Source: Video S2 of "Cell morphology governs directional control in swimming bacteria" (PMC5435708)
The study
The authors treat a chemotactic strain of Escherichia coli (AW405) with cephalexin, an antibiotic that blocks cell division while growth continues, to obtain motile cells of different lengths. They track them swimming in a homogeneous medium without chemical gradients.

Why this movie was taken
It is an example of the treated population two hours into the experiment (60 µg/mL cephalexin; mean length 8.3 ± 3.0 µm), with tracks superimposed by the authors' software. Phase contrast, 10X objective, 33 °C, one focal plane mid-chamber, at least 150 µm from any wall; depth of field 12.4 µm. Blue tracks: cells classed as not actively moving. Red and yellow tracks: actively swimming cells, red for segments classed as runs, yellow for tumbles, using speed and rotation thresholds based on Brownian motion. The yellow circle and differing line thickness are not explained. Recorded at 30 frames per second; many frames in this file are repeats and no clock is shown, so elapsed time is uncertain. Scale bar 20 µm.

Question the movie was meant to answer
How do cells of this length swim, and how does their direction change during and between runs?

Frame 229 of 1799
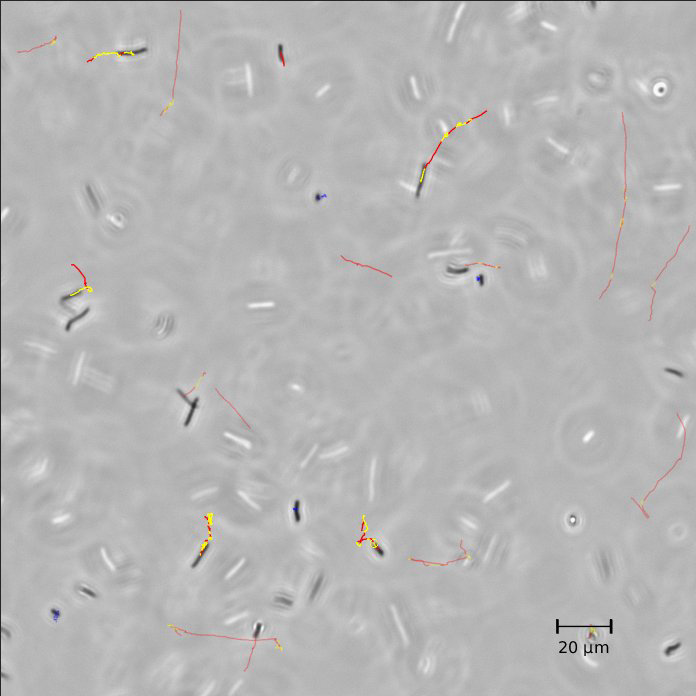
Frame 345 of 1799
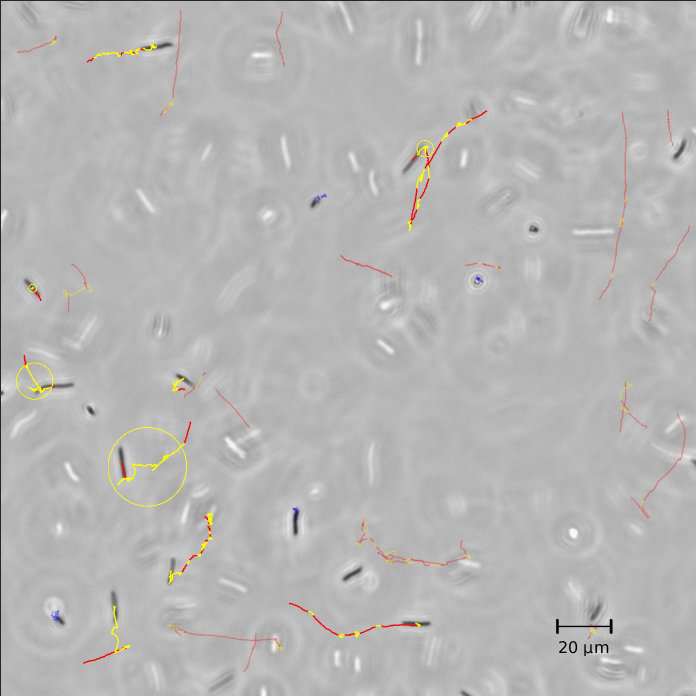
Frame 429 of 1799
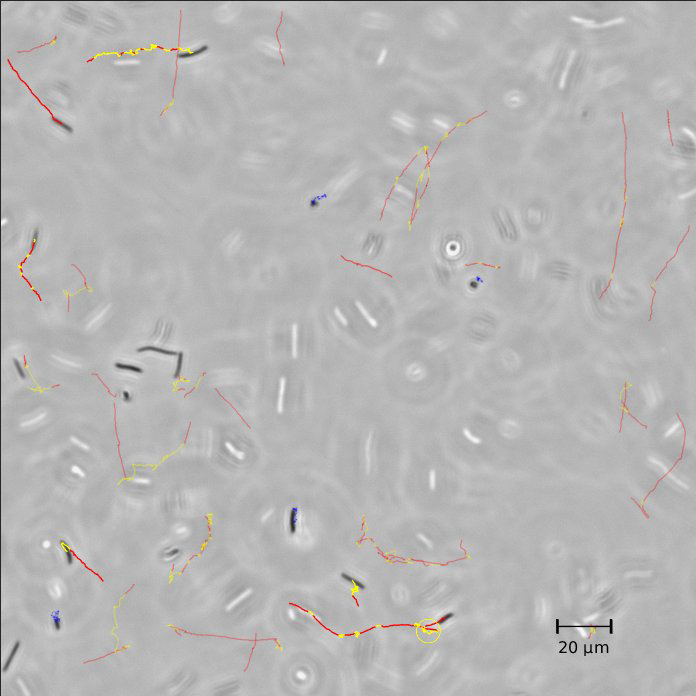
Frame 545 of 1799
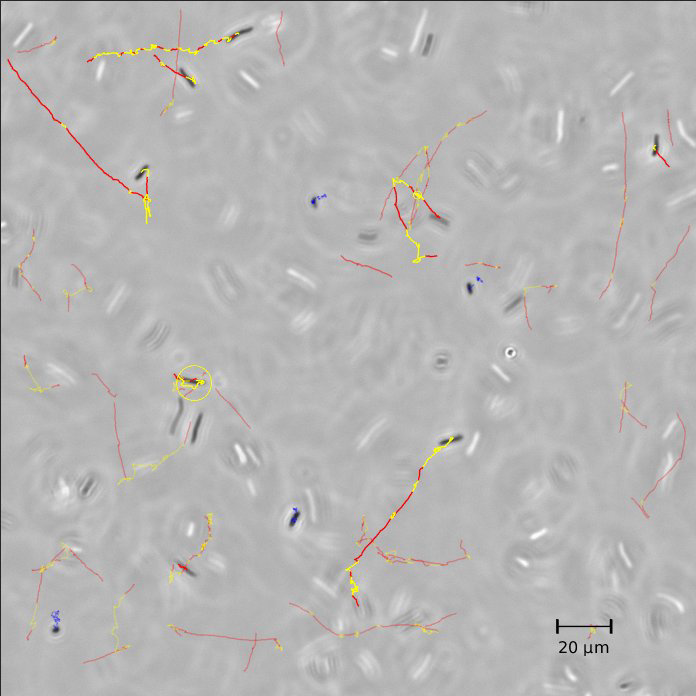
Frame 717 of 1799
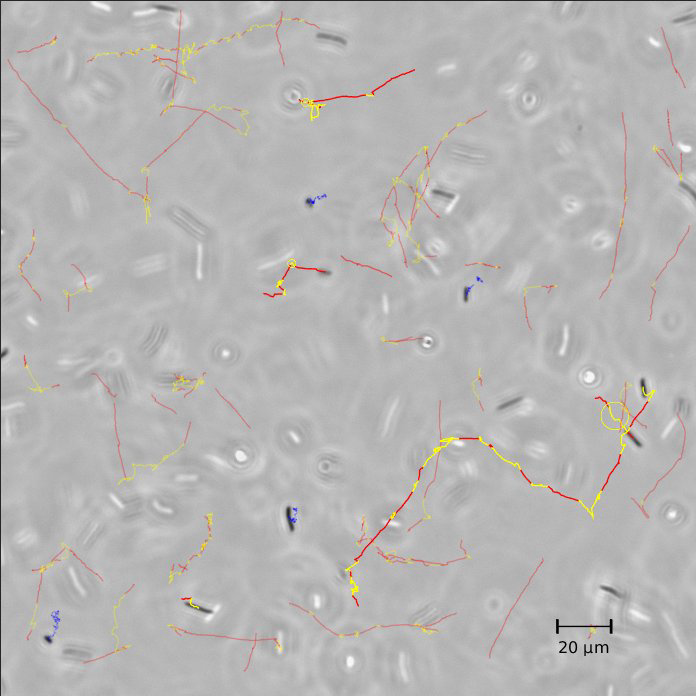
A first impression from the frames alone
Two filaments creep steadily along their own axis at similar low speed while scored mostly as tumbling. Seen: the first cell gains about 12 µm between frames 345 and 429, about 20 µm to frame 545 and about 30 µm to frame 717. The second gains about 15, 20, 12 and 25 µm over later intervals of about 84-124 frames. Taking file frames as 1/30 s, both advance at only about 4-6 µm/s for hundreds of frames, while the fastest long runner covers about 30 µm/s. The second cell's path also bends gradually in one sense over its length, with the body following. Inference: this looks less like a string of tumbles than a sustained slow swimming state, for instance few working motors, opposed flagellar groups giving small net thrust, or a bundle that never forms fully. If so, the run/tumble classification merges slow propulsion with reorientation. Persistent low thrust from few flagella could also explain it without any switching.

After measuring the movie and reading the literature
One slow, bent, rocking cell scored as tumbling
What looked like two slowly creeping bacteria is almost certainly one long, bent cell that moves forward at about 5 µm/s for 46 s while its bend flips about once a second, and the authors' software scores about 83% of that motion as tumbling.

Limits first. This is one cell. The rhythm described below passed in 1 of 21 moving long tracks here, and in the 3 h film 22 of 48 passed against 19.2 expected from shuffled data. No flagella were seen, so cause is untested.

The first reader saw two filaments creeping at a similar low speed while painted mostly yellow, the authors' colour for tumbling. The creeping is real; the two are almost certainly one. The cell leaves best focus near frame 712, moves on uncoloured, passes another cell at 880-895, and is recoloured near 904. The matching speeds are one animal measured twice.

It is about 12 µm long and moves forward at 4.9 µm/s, positive in every 3 s window, with 83-84% of scored steps yellow. Over half seconds it is uneven, from -3.6 to 13 µm/s, so runs mixed with stops are only partly excluded.

What was missed is shape. The body is an arc whose bend reverses about once a second, with sideways motion and turning in step. Non-motile cells of similar length do not do this. A rigid bent rod rolling slowly is the simplest reading; flexing cannot be excluded from one projection.

Does the roll inflate tumbling? The Methods smooth over 0.17 s because bodies are taken to rotate at 24 Hz, and a 1 Hz roll survives that. Removing that band halves over-threshold turning, from 30% to 16% of 0.2 s steps. But with matched thresholds 27% of 1 s steps still turn too fast, so roll is a part, not the whole. My rebuilt rule gives 44-46% tumbling, not 83%. Across the film yellow follows low speed, and bend adds nothing.

The idea that a short window hides slow propulsion has some support: 18% of 0.2 s steps are indistinguishable from Brownian motion, but only 2% of 1 s steps. A separate slow class is not supported; speeds are continuous. Slow, directed, mostly yellow tracks are 1 of 28 here and 16 of 47 at 3 h; the control could not be tested.

The paper already plots slower, longer-tumbling long cells and suggests partial or desynchronised flagella. Simulations predict stronger wobble in long cells. What remains new is small: one measured slow reversal, adding to one cell's tumble score. Full-rate body-angle traces of many bent and straight filaments, with labelled flagella and non-tumbling mutants, would decide it.

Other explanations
1. Ordinary runs averaged with stops (about 20%). For: speed falls to zero or below within a second; the paper describes run-and-stop in long cells. Against: all 3 s windows positive, 0.5 s speed above 10 µm/s only 2% of the time, while faster tracks average 15-22 µm/s. The refuting condition set by the first reader is only partly met.

2. Frequent real tumbling from desynchronised flagella, the paper's view (about 35% as a contributor; overlaps the main explanation). For: turning stays above matched thresholds at 1 s (27%); speed pulses. Against: forward heading kept for seconds.

3. A separate slow class, as proposed (about 7%). Against: 28 scored S2 tracks run from 2.8 to 21.9 µm/s without a clear low-speed gap. By inference, slow cells stay in view longest and are over-represented among long tracks.

4. Flexing instead of rolling (about 10%): not separable here; the cell wall is stiff (established knowledge).

5. Identity swap near 889 (about 10%).

6. Drift, noise or video artefact (<5%): checks.

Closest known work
Nearest opened, besides the source: PMC7940165 (passages only), simulations of elongated peritrichous Bacillus-like cells. Same: larger wobble in long cells (average 21° with one or two bundles, 42° in 'other' arrangements) and faster swimming with one or two bundles. Differs: simulation, no tumble scoring.

PMC5435708 (source, opened). Same: slow long cells and the same suggested causes. Differs: no roll measured.

Not opened, abstract openings only: PMC6048115, propulsion by opposed flagella, theory; PMC7326100, reversal without motor switching; PMC7522084, forward-backward swimming. Maki et al. 2000 on filamentous E. coli did not come up and could already describe this.

Left as new: a measured 1 Hz bend reversal in one real E. coli filament, and that it makes up part of the turning the scoring rule sees.

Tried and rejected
- Withdrawn: my earlier suggestion that the paper's rise in tumble time with length may be a rolling effect. Counts: 1 of 21 in S2, 22 of 48 in S3 against 19.2 by shuffling, partial correlations 0.02 and 0.15.
- Withdrawn as evidence: the drop in turning to 2% at 1 s, made with an unmatched threshold.
- Withdrawn: a torque estimate made by hand, never computed.
- S3 roll test: passes this cell as positive control at 0.2 s sampling but has a false-positive rate near 40%, so it is not informative. One S3 track (3067-3469) looks rhythmic; picked after the fact, so not counted.
- Axial speed against bend size: r = 0.03. Bend against speed in S2: rho -0.49, p 0.003; in S3 -0.16, p 0.30.
- Other slow yellow S2 cells (2.7-5.2 µm/s, 81-90% yellow): no rhythm, net/path 0.46-0.58.
- Band-passed phase advance not used; filtered noise would give the same.
- First tracker lost the cell under the overlay.
- Aliasing from about 9 or 11 Hz by 10 Hz sampling not directly excluded; slow scallops in the authors' overlay argue against it.

